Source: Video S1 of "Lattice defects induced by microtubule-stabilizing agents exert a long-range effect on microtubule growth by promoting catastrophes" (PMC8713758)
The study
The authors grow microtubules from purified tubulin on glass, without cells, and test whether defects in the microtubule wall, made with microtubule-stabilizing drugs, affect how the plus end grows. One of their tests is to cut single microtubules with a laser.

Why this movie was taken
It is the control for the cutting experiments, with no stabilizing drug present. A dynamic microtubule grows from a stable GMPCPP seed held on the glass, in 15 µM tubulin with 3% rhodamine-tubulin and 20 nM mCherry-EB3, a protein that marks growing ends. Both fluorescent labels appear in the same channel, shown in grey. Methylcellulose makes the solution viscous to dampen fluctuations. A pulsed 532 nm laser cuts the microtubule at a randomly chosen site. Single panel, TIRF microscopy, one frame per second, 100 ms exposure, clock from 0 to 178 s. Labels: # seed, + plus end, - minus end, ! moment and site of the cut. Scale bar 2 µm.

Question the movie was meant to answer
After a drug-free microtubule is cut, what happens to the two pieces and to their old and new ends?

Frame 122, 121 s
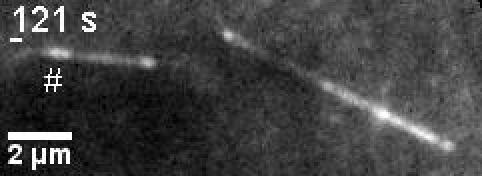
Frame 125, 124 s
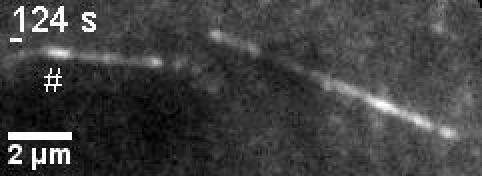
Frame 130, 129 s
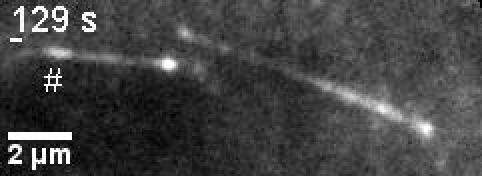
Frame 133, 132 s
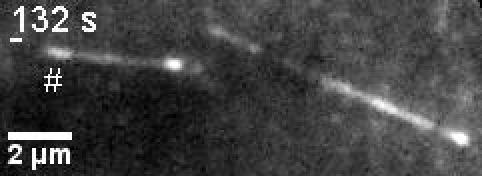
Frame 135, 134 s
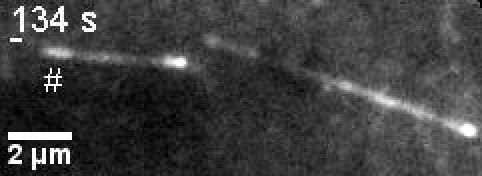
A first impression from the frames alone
A dim band appears to be built into the plus-end-grown wall and stays with the lattice for about 40 s before catastrophe. Seen: the close-ups show a narrow dim break behind the plus-end comet at 121, 124, 127, 129 and 132 s, and again at 147-162 s. By rough reading of the sheets, its distance behind the tip grows from about 0.5 µm (121 s) to about 1 µm (132-134 s), near the end's growth rate. It moves with the rod during the minus-end-first slide at 127-129 s, and its distance from the new minus end stays near 7.5 µm. The notes treated the break at 132 s as transient, but a gap that follows the lattice is not explained by a fixed height effect. Extrapolated back, it was laid down at about 110-116 s, when the sampled frames show a weak comet on this end. Inference: it could be under-labelled wall by chance, or a structural fault made during a faltering growth phase (lost protofilaments or a change in protofilament number). The latter would matter because the study asks whether wall defects affect plus-end growth, and this end later fails without any drug. No causal link is shown. The band is faint at 133-142 s, so its continuity is not certain.

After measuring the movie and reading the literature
A dim label patch rides with the microtubule
In one cut microtubule, a narrow dim patch in newly grown wall travels with the microtubule for about 47 seconds, but its depth is what chance uneven labelling would give, and nothing here shows that it is a fault or that it made the end collapse.

First, what could not be tested: the cause of the band (tubulin and EB3 share one channel) and any link to the catastrophe (one band, one catastrophe, begun out of view). What follows concerns one free piece in one movie.

After the cut, the free piece keeps growing at its old plus end. About 0.5 µm behind that end a narrow dim patch appears at 117 s. It is present in 48 of 48 frames to 164 s, against 2 of 14 frames just before. To ask whether it belongs to wall, glass or comet, I registered the rod on its other, minus-side wall and left the patch out. The patch follows the rod (correlation 0.90, slope 0.90; 0.91 during the slide at 123-135 s) and scatters far less on the wall than on the glass. Meanwhile the tip grows away from it. The observation is right: the patch is in the wall.

Its meaning is a separate matter. The first reader left open chance under-labelling or a structural fault. Registered depth is 0.44. With 3% labelled tubulin, simulation puts the deepest dip in 10 µm of wall at a median of 0.38 and a 95th percentile of 0.52 with all labels glowing; with half, the median is 0.51. Six persistent dips in the attached microtubules measure 0.36-0.71, though their flanks are dimmer and the glass pattern may contribute. Against this, the patch is the deepest dip in the bright part of its own rod, and 0.44 is near the upper limit for a stretch of only 2.5 µm.

The structural option has little behind it. The tip was fainter near lay-down, but no growth pause is detected; the intervals are wide, so modest slowing remains possible. No bright EB3 or tubulin spot was seen at the patch and it does not fill in. A one-protofilament change would alter brightness only about 8% (inference). Shrinkage crosses it without a visible pause at one frame per second.

The paper itself uses 'synchronous displacement of fluorescent speckles' along the shaft, citing the figure of this movie, and rhodamine speckles are used elsewhere as wall-fixed marks. The other two movies show lasting dim bands but are saturated, contain drug and could not be registered. What is new is only the measurement of this one patch. Chance speckle is about 88% likely; a fault linked to the collapse, 3%.

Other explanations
1. Structural fault (lost protofilaments or changed number), about 6%. For: tip signal weaker at about lay-down. Against: no pause detected (intervals wide); no bright EB3 or tubulin spot seen at the band and it does not fill in; a one-protofilament shift changes brightness only about 8%, and this depth would need close to half the wall missing over about 0.3 µm (inference); shrinkage crosses it between frames 166 and 167 with no pause visible at 1 s. No test here can exclude a small fault under a speckle.
2. Glass-fixed height or illumination effect, about 3%: contradicted by the registration test, though it adds modulation.
3. Mere gap between comet and wall, under 2%: it later moves away from the tip.
4. Uneven EB3 on the wall, a few percent: inseparable in one channel.
Link to the catastrophe: untested, 1 band and 1 catastrophe, which began out of view at least 45 s after lay-down.

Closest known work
Nearest, opened in passages: PMC8713758 (source), same movie, says speckles move with the shaft. Left over: only the position, depth and duration of this one band. PMC4569553 (passages opened): rhodamine speckles as wall-fixed marks in displacement-straightened kymographs; stabilised gliding microtubules, not dynamic ends. PMC5576077 (passages opened): wall gaps judged by reporter-tubulin incorporation and EM; this movie has neither. PMC7280784 (passages opened): damaged sites gain tubulin signal during repair; damage by laser or drug. The classic account of how microtubules get speckles is from memory and was not found by search.

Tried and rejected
Results against my reading or inconclusive: (a) within the moving rod this is the deepest dip in the bright wall; (b) minus-end-aligned averages gave only 0.14 in frames 118-136, then 0.30 and 0.48, from imperfect alignment and nearness to the comet; (c) regression on tip gave coefficient 0.69 and the raw minus end a correlation of 0.66, short of 1; band-only-excluded registration raised it to 0.90; (d) lengthening in 128-136 came out at 7.5 (4.4-10.9) µm/min, showing that end tracking is noisy; (e) tip signal did weaken near lay-down; (f) a pre-cut rate of 2.5 µm/min came from a rough threshold and was not used. Failed steps: first minus-end tracking was cut off at the left; the first simulation crashed at 10 µm and was rerun. sm03 contains two passes. Cannot be run here: separate EB3 and tubulin channels, label-free imaging, many fragments.

